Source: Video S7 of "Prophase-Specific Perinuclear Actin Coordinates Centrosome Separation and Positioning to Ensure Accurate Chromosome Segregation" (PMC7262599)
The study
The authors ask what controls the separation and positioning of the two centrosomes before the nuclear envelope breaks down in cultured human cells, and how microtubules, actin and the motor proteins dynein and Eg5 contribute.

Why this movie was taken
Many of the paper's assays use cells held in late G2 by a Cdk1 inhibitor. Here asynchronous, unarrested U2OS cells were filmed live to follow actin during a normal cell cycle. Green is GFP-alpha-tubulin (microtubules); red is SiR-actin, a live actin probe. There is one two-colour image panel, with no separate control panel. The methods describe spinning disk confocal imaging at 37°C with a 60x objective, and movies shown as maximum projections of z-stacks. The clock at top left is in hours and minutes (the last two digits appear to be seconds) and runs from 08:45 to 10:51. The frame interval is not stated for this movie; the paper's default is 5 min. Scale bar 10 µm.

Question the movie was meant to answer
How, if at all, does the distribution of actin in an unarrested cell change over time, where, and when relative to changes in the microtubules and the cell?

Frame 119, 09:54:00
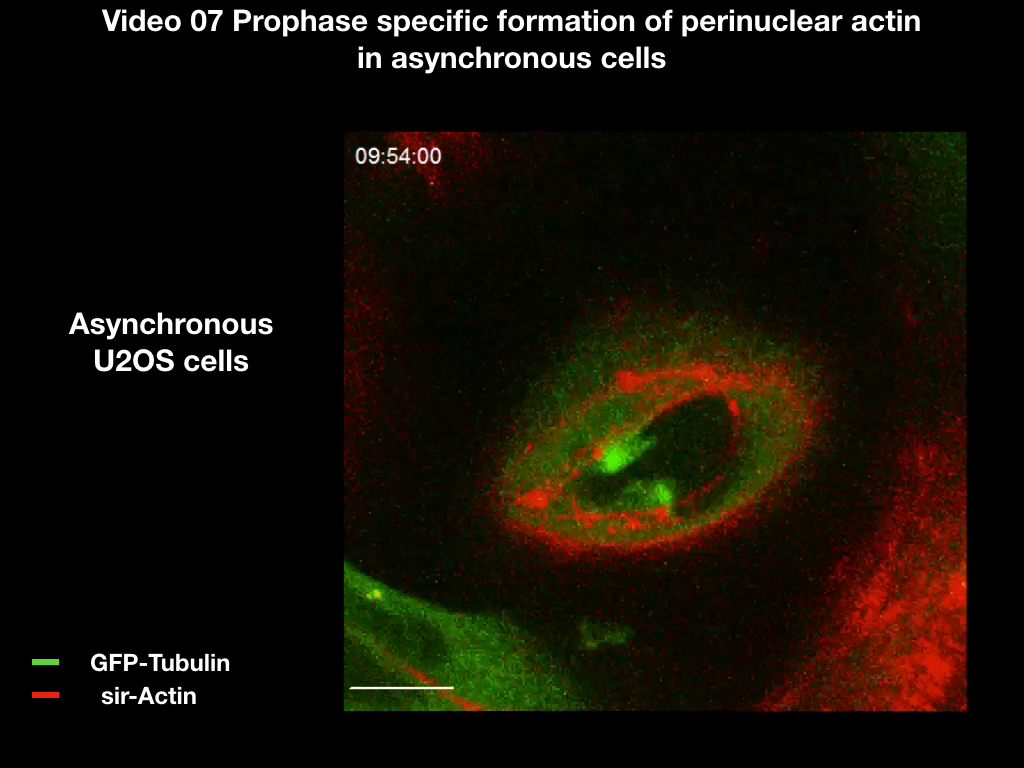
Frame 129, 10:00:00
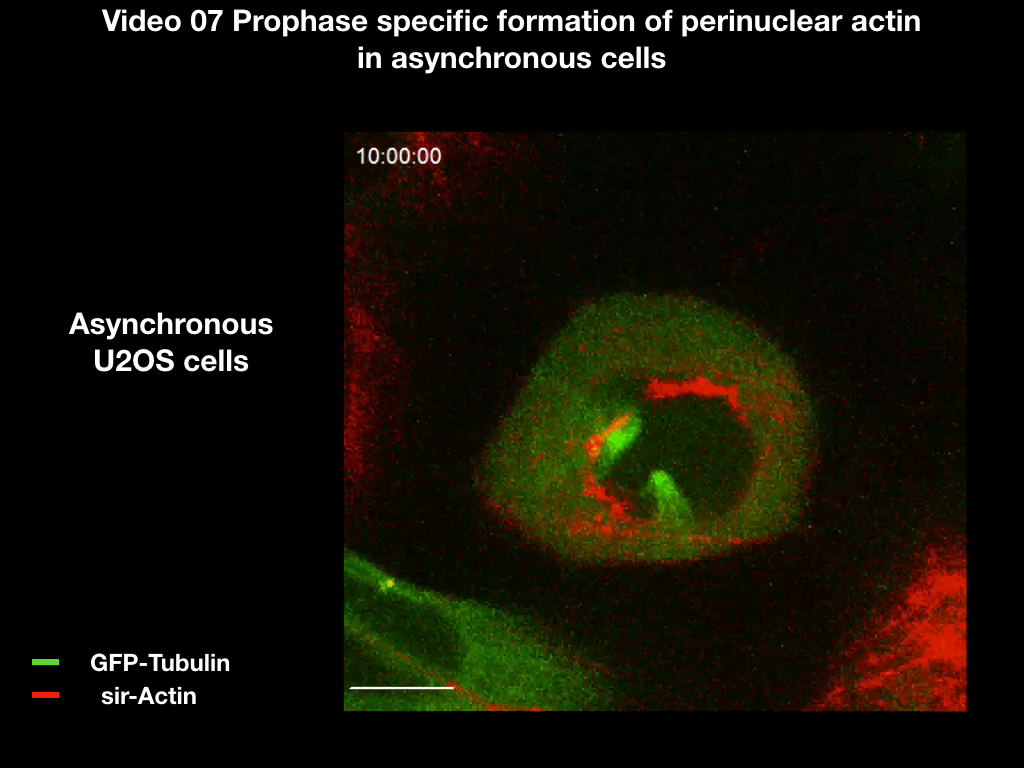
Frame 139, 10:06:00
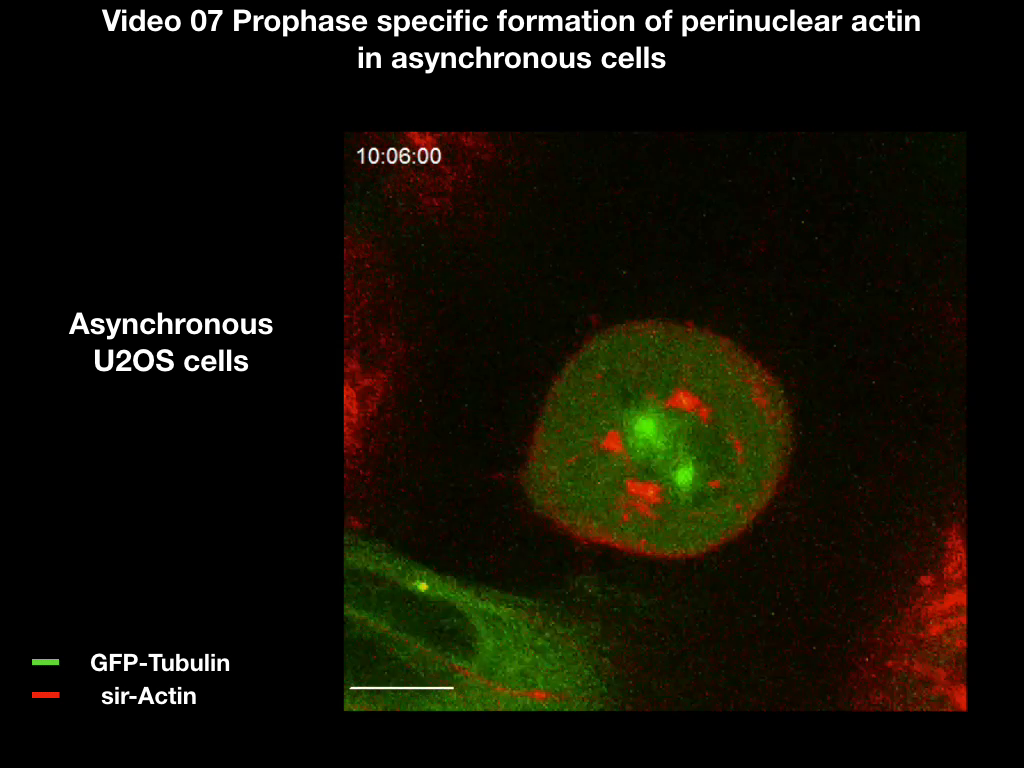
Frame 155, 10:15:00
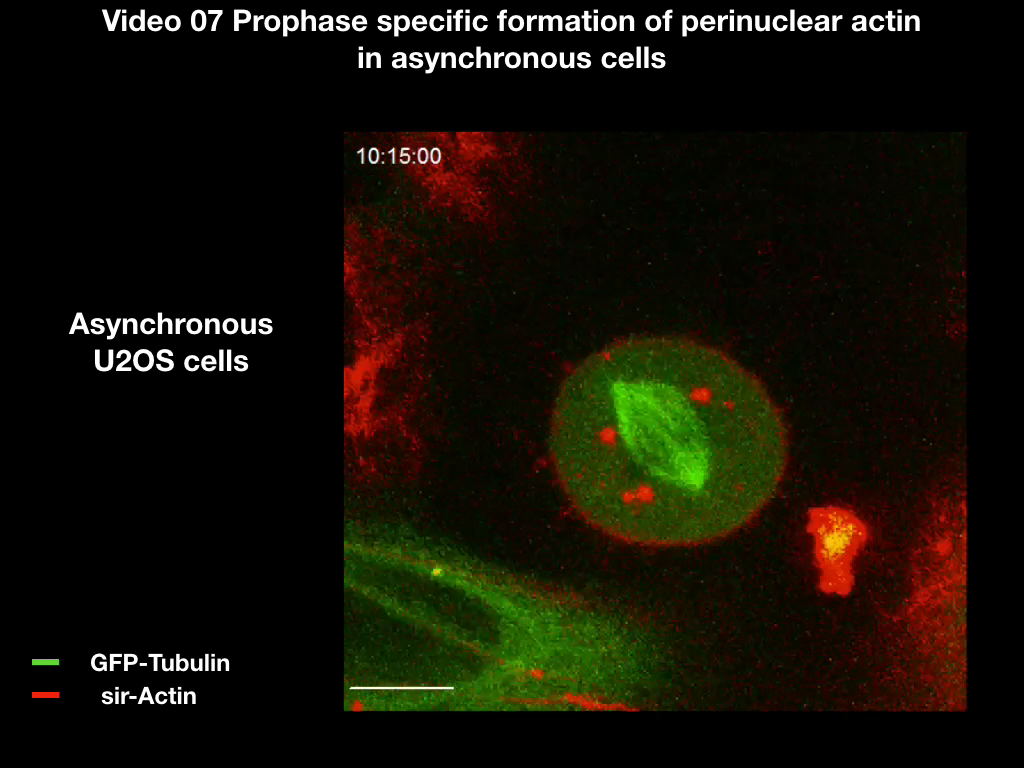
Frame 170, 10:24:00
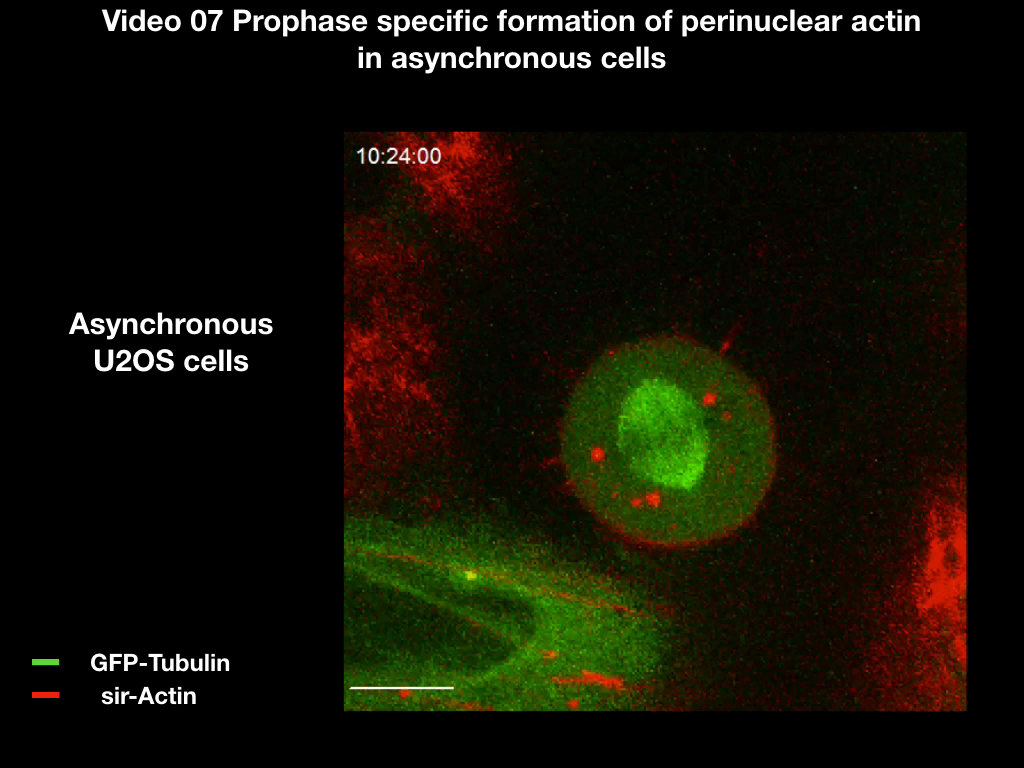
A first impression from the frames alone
The cell divides across, not along, its last adhesion axis, and the remaining retraction fibres flank the furrow. Seen: at 09:54-09:57 the cell and lens-shaped nucleus are drawn out between two opposite pointed anchorages. The spindle from 10:09 lies roughly perpendicular to that line and keeps this orientation broadly to anaphase. Fine external actin strands at 10:21-10:36 sit mainly on the two sides facing the former anchorages. At 10:42 strands of this kind flank the furrow and do not lie beyond the poles. Established: in patterned cells, retraction fibres usually attract spindle poles, and long-axis rules predict division along the stretched axis. Inference: this cell's axis may have been set by the prophase nucleus, since the centrosome pair at 09:54 lies across the narrow width of the lens in nearly the same direction as the later spindle. Prophase centrosome placement could then override the adhesive cue. One cell could do this by chance, and faint strands may be missed.

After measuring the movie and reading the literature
One cell divided across its last stretched axis
One of three filmed human cancer cells divided roughly at right angles to the direction it was last stretched while rounding up, whereas the other two divided close to their stretched direction; why this one differed was not tested.

The tests that would settle this reading (many cells, a membrane marker, marked nuclear breakdown, perturbation of the nucleus or LINC complex) cannot be run on these movies. The one repeat available came out against it: 1 of 3 unarrested U2OS cells divided across its last long axis.

What is seen. As this cell rounded up it passed through a pointed shape, then divided across it. Its long axis at 09:54-09:57 was 21-22° by area (ratio about 1.45) or about 40° by edge distance. The spindle lay at 107-138° and anaphase at 125-129°, so the crossing angle was 76-90° in anaphase. The pointed shape was brief: one tip had gone by 10:00. The nearly round metaphase cell had a faint axis at 145-170°, only about 30-45° from the spindle.

External actin strands lean toward the equator: 56% of signal within 30° of the 22° axis against 40% if uniform, with the neighbour's sector left out. With it included the lean is 40% against 33%. Strands flank the furrow at 10:39-10:45. Weaker ones occur elsewhere, and part of one polar side is hidden, so absence beyond the poles is not shown.

What is inferred. The two asters lay at 126-146° from 09:54 to 10:03 and the spindle formed close to that line. Simple carry-over in a weakly elongated cell is the best account, at about 50%. But at 09:51 the pair was at 93°, and the nuclear axis changed from about 160° to round to 26° in six minutes. That the nucleus set the axis, or that adhesion was overridden, is untested.

In Video S1, cell 1 was elongated at about 81-107° and divided at 72-80°; its early spindle matched the centrosome axis (about 45-58°) but the line was not kept to division. Cell 2 was elongated at about 145-156° and divided at 135-140°; its centrosome axis wandered from about 140° to 103° and back. Both divided close to the long axis, and carry-over in them was partial.

In the source paper, Figure 5C prints this cell for perinuclear actin only, and Figure 7D already shows that the spindle usually turns little from the centrosome axis at breakdown. The nearest opened paper, PMC12193269, reports that the last prometaphase axis predicts division to about 10°, and that a subset of cells misaligns with the interphase axis. PMC10791920 reports nuclear-axis placement in RPE-1 but failure in U2-OS on lines, which weakens the proposed cause. What remains is one unusual cell, worth counting in a larger set.

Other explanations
(1) Ordinary scatter around the long-axis rule, about 28%. For: 2 of 2 comparison cells follow the rule; a subset of HeLa cells misaligns with the interphase axis (PMC12193269). Against: mean deviations from the long prometaphase axis there are about 9-12°, so this cell would be an outlier, though in another cell line.
(2) Hidden adhesion geometry or a neighbour, about 14%. For: third spread margin at upper left; faint strands elsewhere; a neighbour touches the cell from about 10:27; bright structure in a neighbour fades during rounding, so the basal plane may be poorly sampled. Against: the spindle was near its final axis by 10:06-10:12, before contact, and the strongest strands lie at 45-57° and 186-219°.
(3) Edge-retraction rule (PMC4910015), about 8%. Against: cumulative retraction 09:54-10:12 points along 35° (strength 0.48). For: the largest single step, 09:48-09:51 (mean 17 px), points at 127° and 10:00-10:03 at 146°, both weakly (0.22, 0.27); from 09:48 the cumulative axis is 48° (0.35). Not excluded.
(4) Artefact: projection, repeated frames or threshold cannot explain the crossed spindle and cell axes; they could explain the apparent lack of polar fibres.

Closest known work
Nearest, PMC12193269 (opened): the long prometaphase axis predicts spindle orientation; a subset of HeLa cells misaligns with the interphase axis. What is left as new: one U2OS cell crossed even to its late rounding axis, with strands beside the furrow.
PMC10791920 (opened): RPE-1 cells place centrosomes on the shortest nuclear axis through a LINC/NE-dynein nuclear cue, independent of external cues. Same idea as the first reader's mechanism. Differs, and counts against it: U2-OS cells on lines fail to do this.
PMC4910015 (opened): spindle directed toward the retracting, retraction-fibre-rich cortex; opposite to this cell's broad pattern.
PMC7521479 (opened): monopolar spindle movements not influenced by local adhesion or retraction fibres; bipolar spindles rotate to the long axis. Differs: this spindle did not.
PMC8014196 (opened): review of shortest-nuclear-axis placement and later cortical control.
PMC6597755: search result only, not opened. Théry 2005/2007, Fink 2011 and Nunes 2020: seen only as citations.

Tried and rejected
Nuclear segmentation before 09:45 was unreliable (areas jump) and is not used. Cell masks from 10:27 merged with the neighbour, so no cell-axis value is used after that. In S1 the scale bar was sometimes picked as a spindle object; those rows were dropped, and some S1 cell masks touched the panel edge, so those axes are approximate. Higher spindle thresholds at 10:33-10:39 picked single half-spindles (about 23-30°) and were dropped. The edge-retraction rule was tested: broadly against, two weak steps for. No permutation test of fibre direction was made.

